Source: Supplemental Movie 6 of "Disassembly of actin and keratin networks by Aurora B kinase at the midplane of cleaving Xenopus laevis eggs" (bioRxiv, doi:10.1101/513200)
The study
The authors use cell-free, actin-intact Xenopus laevis egg extract, and fixed zygotes, to ask how the chromosomal passenger complex (CPC), which contains the kinase AURKB, influences the cytoskeleton of bulk cytoplasm around the time of cytokinesis.

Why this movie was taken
Magnetic beads (2.8 µm) coated with anti-INCENP antibody recruit and activate the extract's own CPC, giving an artificial local source. The extract was put into interphase with calcium and squashed in a layer about 20 µm thick between coverslips at 18-20 °C. This is the condition without nocodazole or AURKB inhibitor, so microtubules can form. Three greyscale panels show the same field: actin (top left, Lifeact-GFP, F-actin), keratin (top right, Alexa 568 anti-keratin antibody) and tubulin (bottom left, Alexa 647-labelled tubulin). The bottom right panel is text only. CPC itself is not shown. Printed times: start 40 min, end 64 min; 8 frames, so about 3.4 min apart if evenly spaced. Scale bar 100 µm. No arrow marks the beads in the frames.

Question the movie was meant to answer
What, if anything, happens to actin, keratin and microtubules around anti-INCENP beads over time, and over what distance?

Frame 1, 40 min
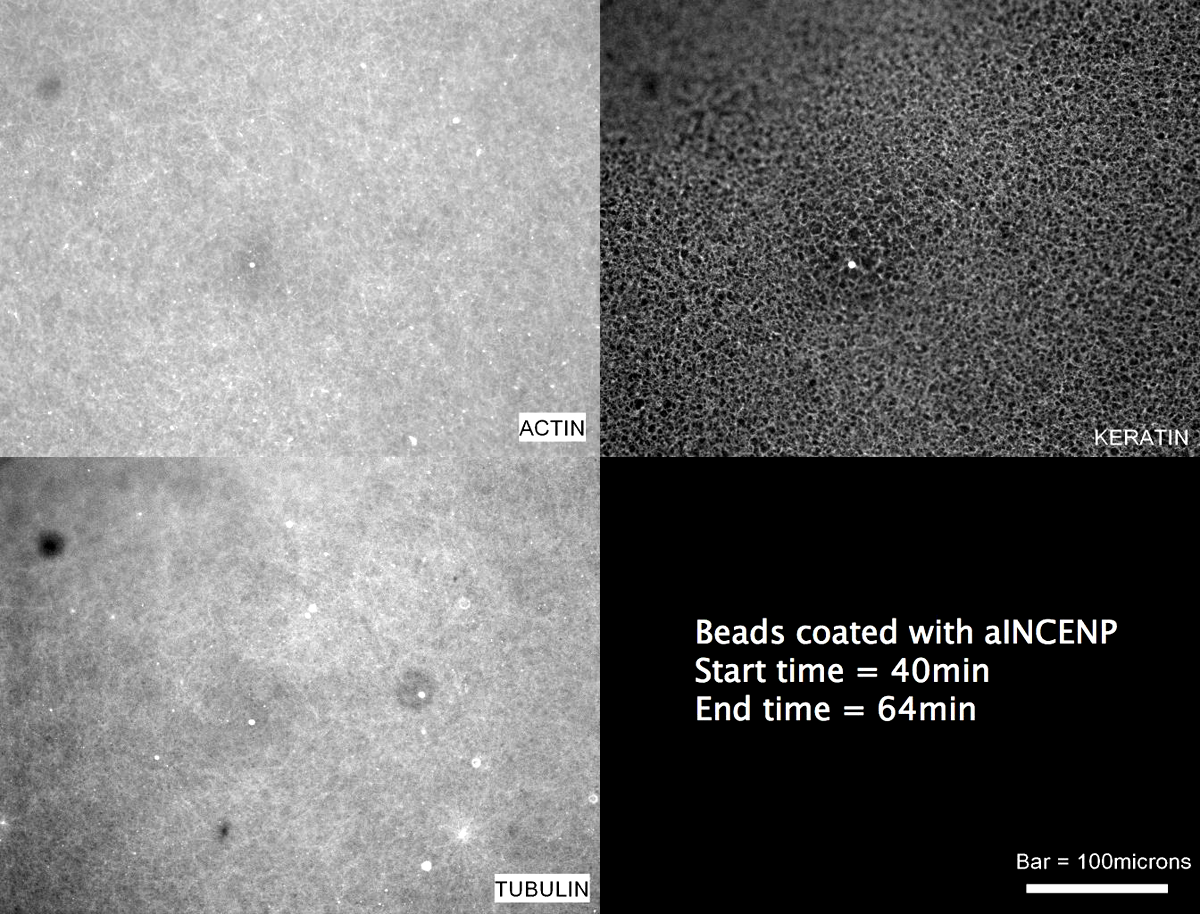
This is undiluted egg cytoplasm without a cell: it keeps the egg's actin, keratin and tubulin, and after calcium it behaves as interphase, with dynamic microtubules and two other filament networks interpenetrating through the bulk. In dividing eggs, the CPC gathers where microtubules from neighbouring asters meet, and its kinase AURKB helps mark the cleavage plane. Here a bead coated with anti-INCENP replaces that source, concentrating CPC so that AURKB molecules can activate one another. The test is whether the kinase remodels the surrounding filaments, and how far its influence reaches.

At 40 min all three polymers are assembled. Keratin forms a continuous mesh with pores of a few microns, F-actin a finer felt, and microtubules a dense, mostly unoriented lawn with one small aster-like focus far from the bead. The bright spot shared by all three panels is probably the bead. Around it the keratin mesh is already sparser and coarser to roughly 40 µm, and F-actin is slightly depleted within about 20 µm, while microtubules show little clear change. This suggests the local response has begun, keratin most visibly, though one frame cannot exclude uneven loading or displacement by the bead. The blurred patch in the far corner is probably out of focus, so its weak keratin is not evidence of disassembly.

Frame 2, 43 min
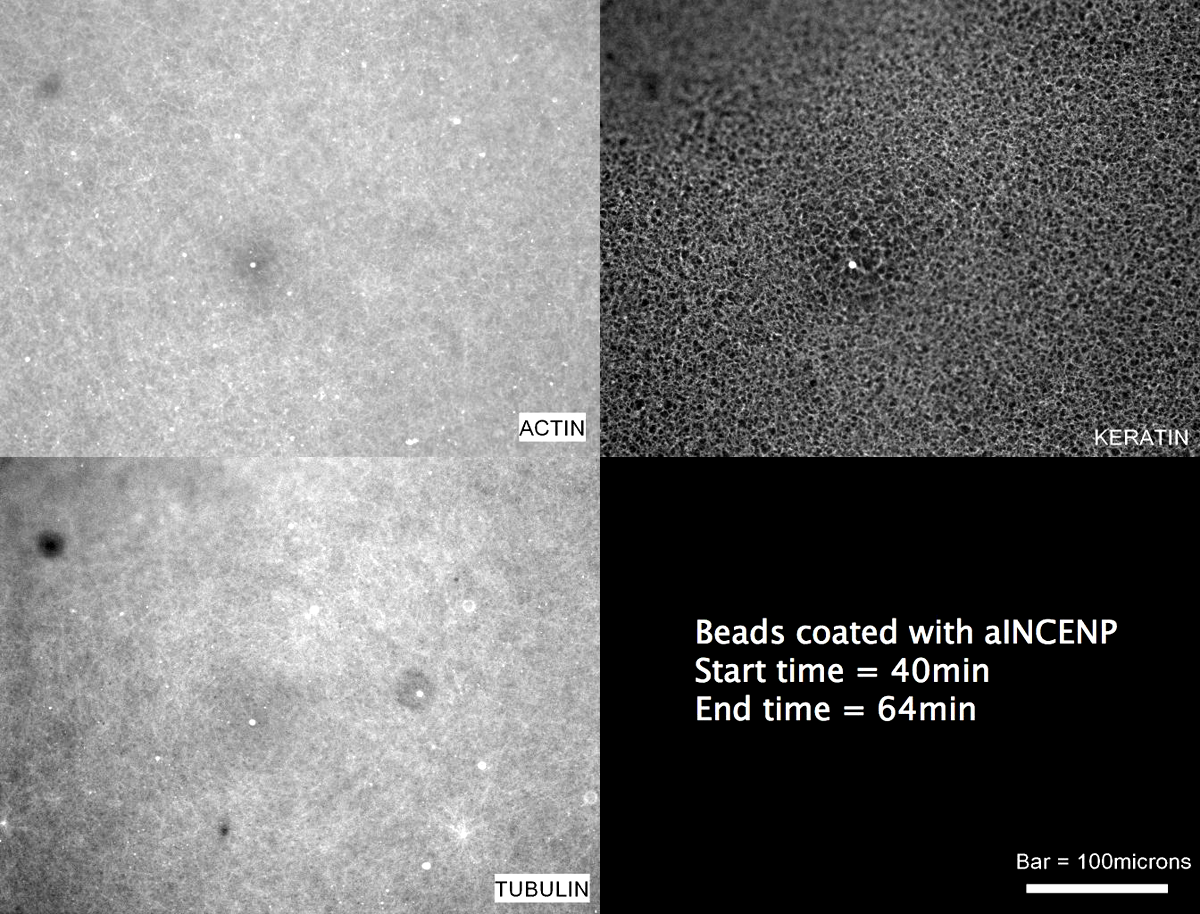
The F-actin network near the bead keeps thinning. The Lifeact-poor zone is darker and clearer than at 40 min, reaching roughly 25 µm, while actin farther away remains a continuous felt. The bead has hardly moved, so this looks like local net loss of filaments rather than a hole left by a drifting bead. The likely cause is bead-activated AURKB shifting actin turnover toward disassembly, but outward contraction of the gel could also thin it, and this interval cannot separate the two.

Keratin stays sparse and coarse to about 40 µm with no clear advance, so most of its visible response probably came before filming or is now slow. Microtubules look slightly dimmer and less textured within about 35-40 µm of the bead, but the change is close to the unevenness of the lawn and needs later frames. They have not organised into an aster around the bead, and the distant focus persists.

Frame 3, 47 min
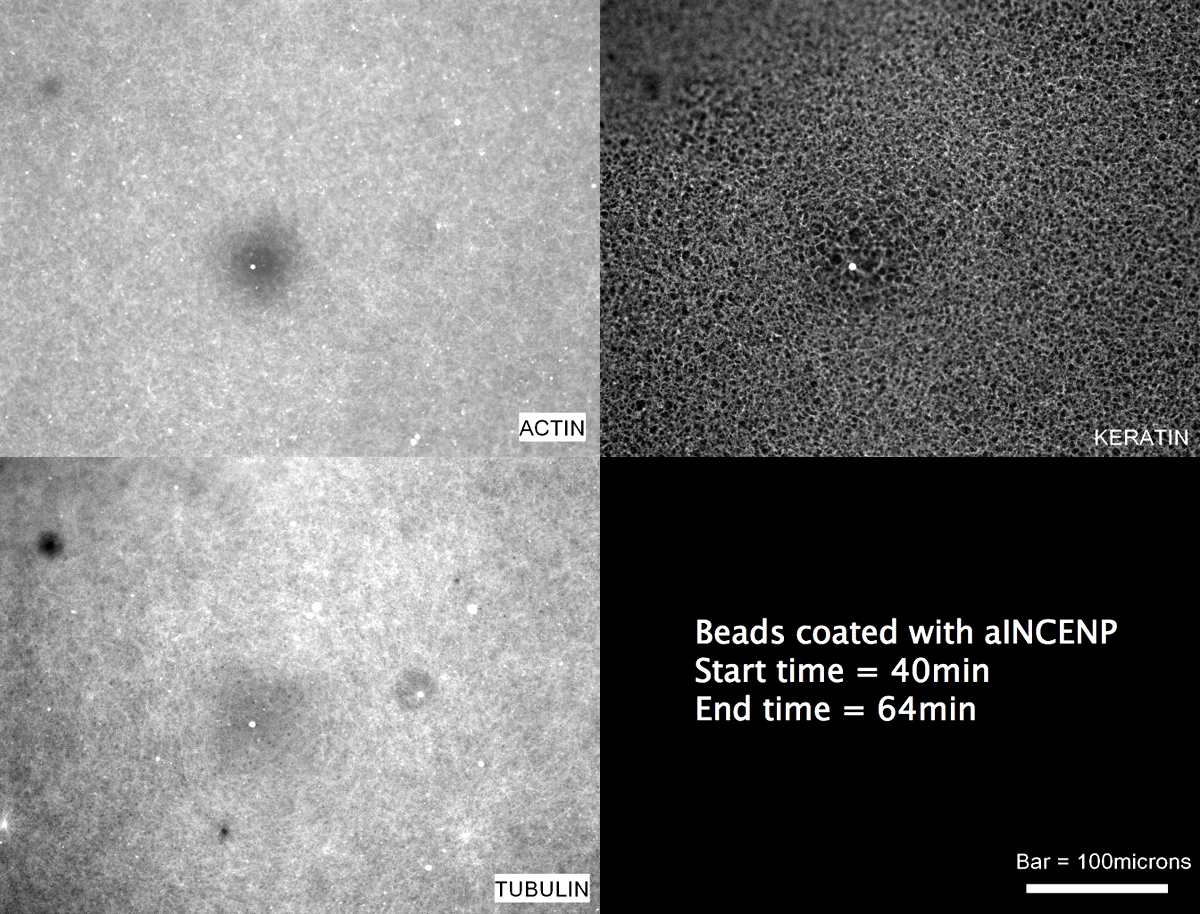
F-actin loss around the bead has accelerated: the faint thinning of 43 min is now a strongly Lifeact-poor zone, down to about half the surrounding signal near the bead and fading gradually into intact felt at about 30-35 µm. No dense actin rim has built up at its edge. The keratin mesh has begun to creep outward, but by less than 1 µm, far too little to open this zone if actin moves with it. Net disassembly is therefore the better reading, with a slight gel retraction alongside. The graded edge would fit AURKB activity falling off with distance from the bead, but kinase activity is not imaged.

Microtubules now show a real local response, firming up the earlier hint. Within about 35-40 µm the lawn is dimmer and less fibrous, with small dark specks, perhaps organelles that exclude tubulin. Probably AURKB is destabilising microtubules or suppressing their growth. The distant aster-like focus has become indistinct, too far away to attribute to this bead.

Keratin remains sparse to about 40 µm, with little further change in density.

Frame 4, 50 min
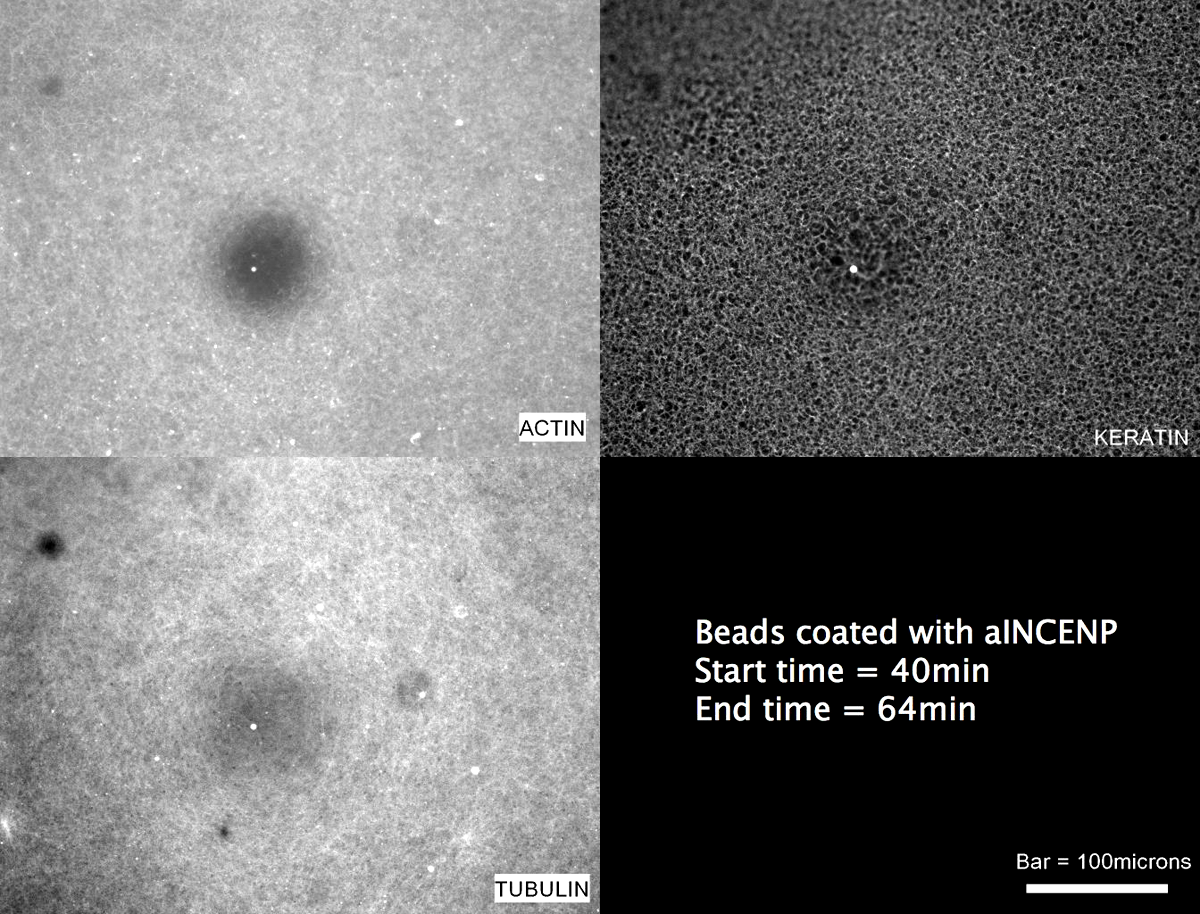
The extract keeps losing F-actin around the bead. Lifeact signal within about 20 µm has fallen to a little under half that of the surroundings and looks nearly featureless; how much of the remainder is soluble probe is unknown. The depleted zone has widened to about 35 µm in radius. Its boundary falls more steeply mainly because the centre is deeper: the transition is still about 20 µm wide, so this does not yet show a threshold-like switch. AURKB activity spreading from the bead, by diffusion or by relay, would fit. Still no dense actin rim has formed, and the keratin mesh has moved outward only about 1.5 µm since 40 min, so disassembly remains favoured over tearing and retraction.

The microtubule-poor zone has also deepened and grown to about 45 µm, but residual tubulin texture shows only partial loss.

Keratin strands still cross the actin-poor region as a coarse, wide-pored mesh, now slightly thinner beside the bead, so the networks respond to different degrees. The actin clearing is centred about 10 µm to one side of the nearly stationary bead, and the sparse keratin leans the same way, suggesting uneven spread or gel movement.

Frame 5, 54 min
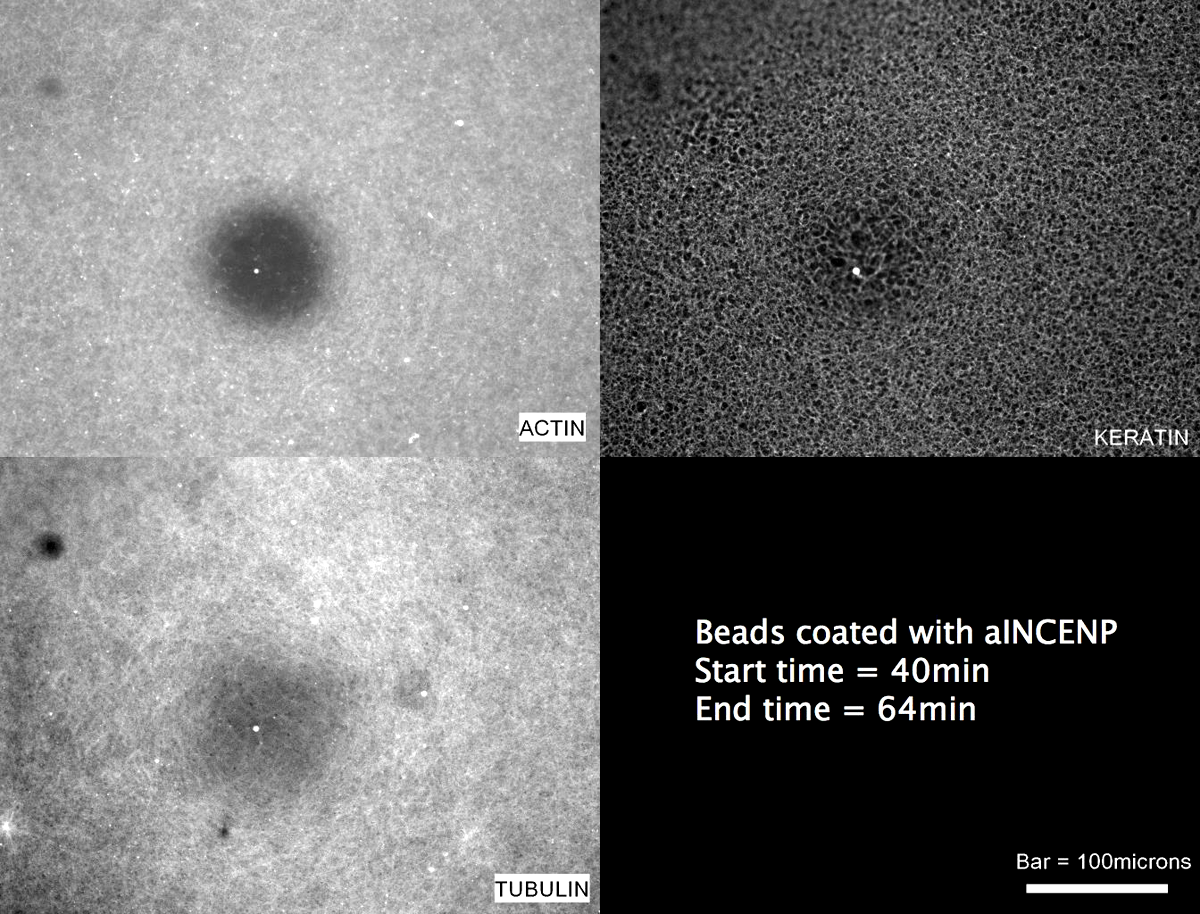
The F-actin clearing is now both spreading and still deepening. Lifeact in the centre drops further, from just under half to about 40% of the surroundings, so loss was not complete at 50 min. The boundary has moved outward on all sides to about 42 µm, roughly 2.5 µm per minute. The felt outside looks normal, with no dense rim even though the cleared area has grown by more than half. That further favours disassembly at an advancing boundary over retraction. A travelling front of AURKB activity could produce it, but so could diffusion of kinase or its products from the bead, and radius alone cannot tell them apart.

The microtubule-poor zone has also widened, to about 50-55 µm, and darkened, still ahead of actin and still incomplete. Microtubules along its border now tend to run around the zone rather than in all directions. Far away, the lawn and an aster-like focus at the field margin remain, so the loss is local.

Keratin is responding too: its strands still span the clearing, but the sparse region now extends to about 45-50 µm and the surrounding mesh has retracted about 2.4 µm since filming began. The mesh therefore survives actin loss but is being stretched as the clearing opens.

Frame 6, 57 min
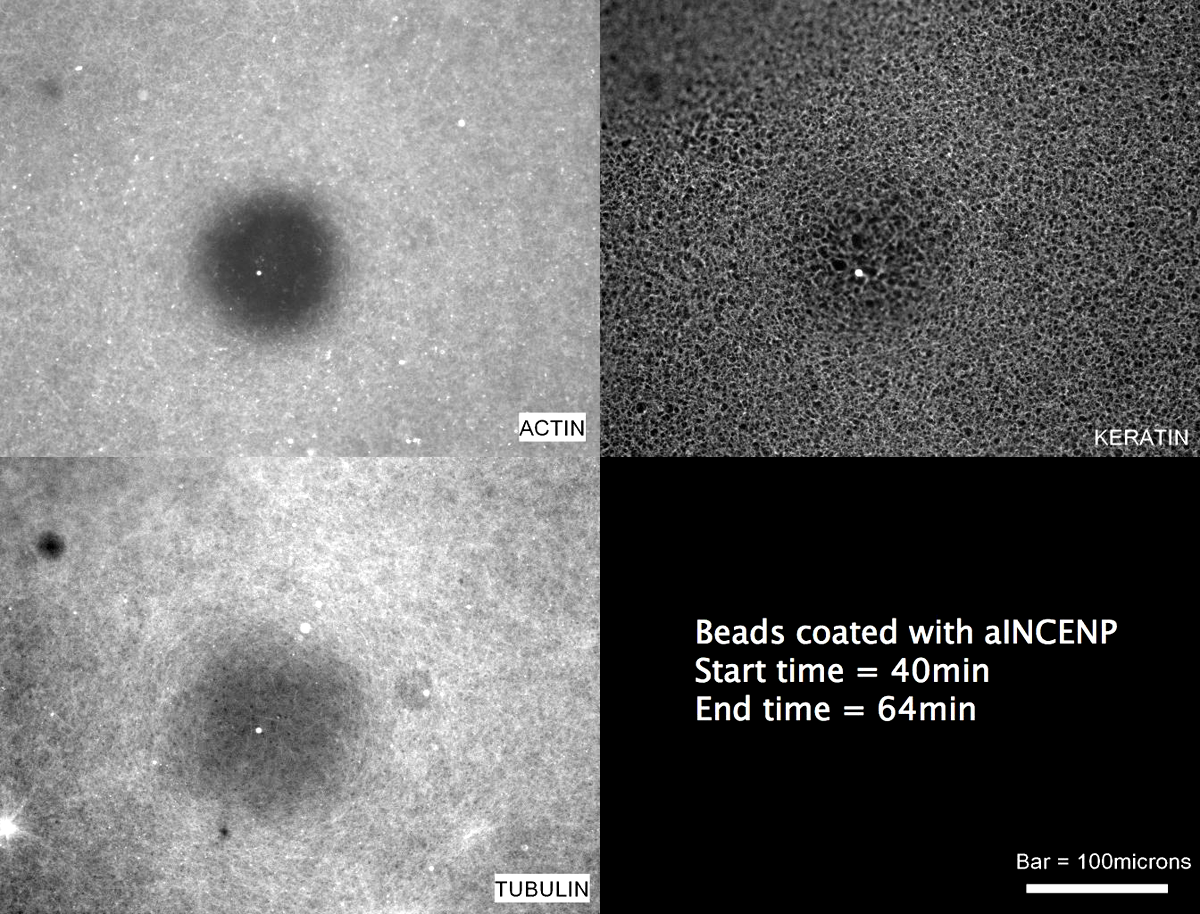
The F-actin-clearing front is still advancing at a little over 2 µm per minute, taking the Lifeact-poor zone to about 50 µm in radius. Each interval adds slightly less than the last, so the front may be beginning to slow. Elsewhere, on chromosomes of human cells, self-renewing Aurora B activity spreads at constant speed (PMC4798973); here neither such a relay nor simple diffusion from the bead is favoured yet. Still no dense actin rim has formed. Only scattered Lifeact-positive specks remain inside, perhaps resistant actin clumps.

Microtubules respond more strongly this interval: their depleted zone reaches about 60-65 µm, with a clearer, rounder boundary, still ahead of actin. Surviving fibres show the loss remains partial, and near the bead they lean toward radial, whereas those along the border run around it. The aster-like focus at the field margin is brighter and a second, faint patch shows at another edge, so the extract can still assemble microtubules away from the bead.

Keratin's coarse region has widened to about 50 µm and the mesh around it has now moved outward about 3 µm in all, but strands still cross the actin-cleared region.

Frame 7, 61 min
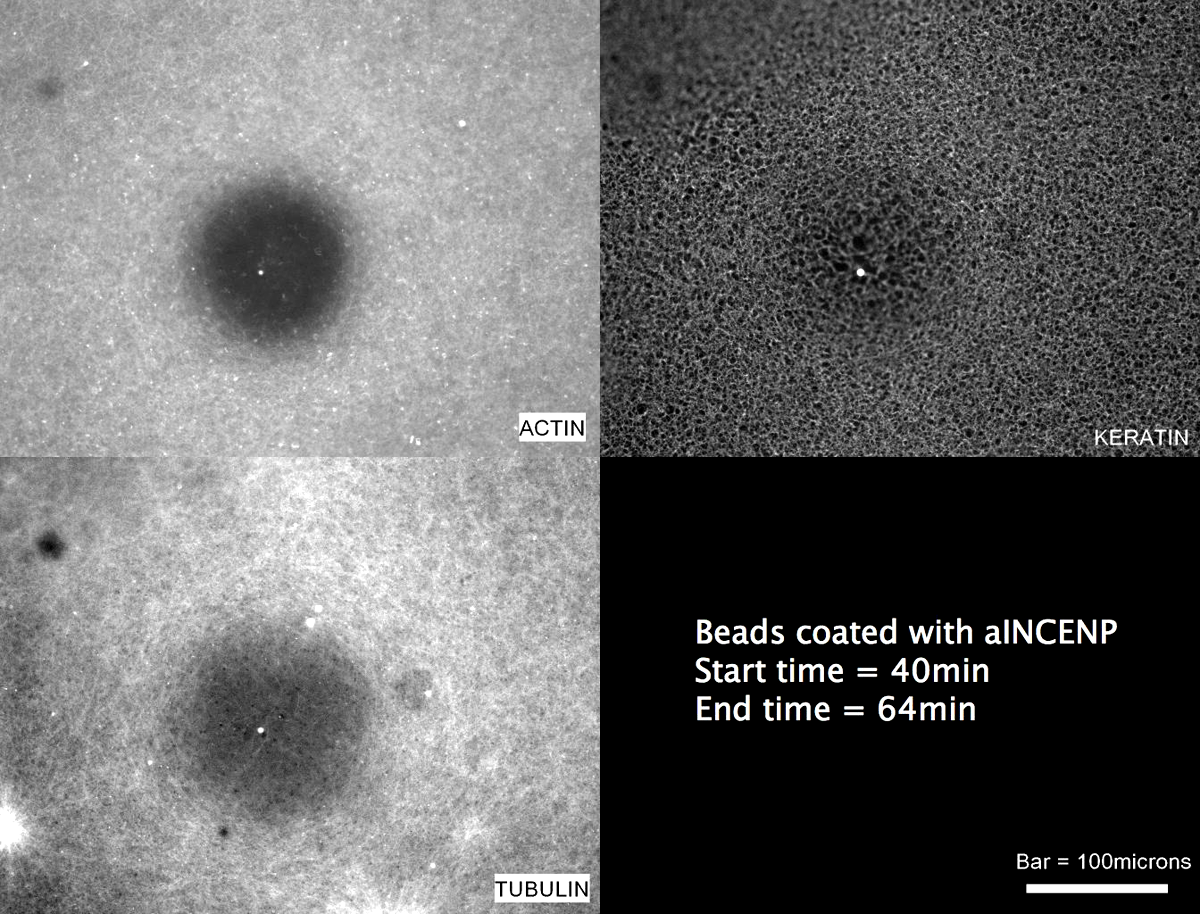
The F-actin-clearing front keeps moving into intact felt at just under 2 µm per minute, bringing the Lifeact-poor zone to about 55-58 µm in radius, while the centre goes on dimming. It still has no dense rim. The pace has now fallen in each interval since 50 min. That weakens the case for a simple constant-speed relay of AURKB activity and fits spread by diffusion at least as well, though the soft edge leaves error.

Microtubules also keep retreating: their depleted zone widens to about 65 µm and becomes darker, with a sharper edge, so actin's front is only slightly closer behind. The lawn inside has thinned enough to show individual long microtubules and more of the dark specks. Such sparse survivors suggest AURKB lowers nucleation or stability without abolishing polymer. They form no aster at the bead.

Away from the bead, the marginal aster is larger and brighter, and the second patch at another edge has brightened sharply, so assembly remains active there.

Keratin continues to coarsen: the sparse region reaches about 55 µm, and the mesh just outside has moved outward about 4 µm in all. Its strands still span the cleared region, stretched rather than severed.

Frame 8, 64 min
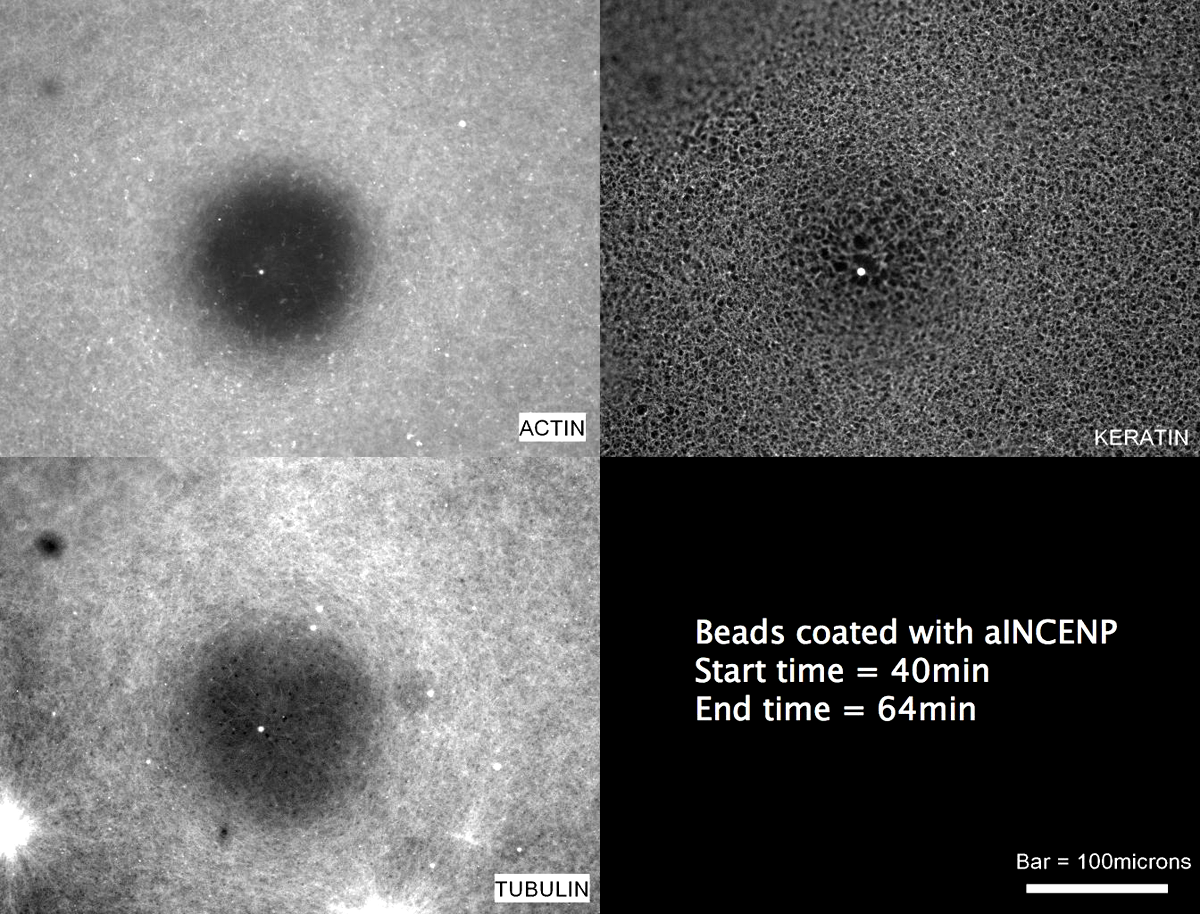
The F-actin-clearing front is still moving 24 min into filming, but at only about 1.5 µm per minute, and the Lifeact-poor zone now reaches roughly 60-65 µm in radius. Its edge has broadened as it slowed, and the felt beyond remains intact without a dense rim. Disassembly by AURKB signal spreading from the bead remains the best reading; slowing with a softening edge resembles diffusion more than a steadily self-renewing wave, but does not exclude a relay that weakens.

The microtubule-poor zone widens only a few microns, to about 65-70 µm, and keeps darkening inside. Thin, long survivors stand out, some roughly radial near the bead, too sparse to call an aster, while fibres outside curve around the border. At the field margin the asters are larger, and the second patch now shows rays, so the extract still assembles microtubules and the loss is local.

Keratin gaps beside the bead have enlarged, and the mesh at 45-90 µm has retracted about 5 µm since 40 min, yet strands still span the clearing. Stretching accounts for much of the keratin thinning away from the bead, while close to it some keratin is probably also lost. Microtubules thus respond farthest but leave survivors, actin leaves only specks, and keratin responds least. Without CPC imaging or a control bead here, attribution to AURKB stays inferred.

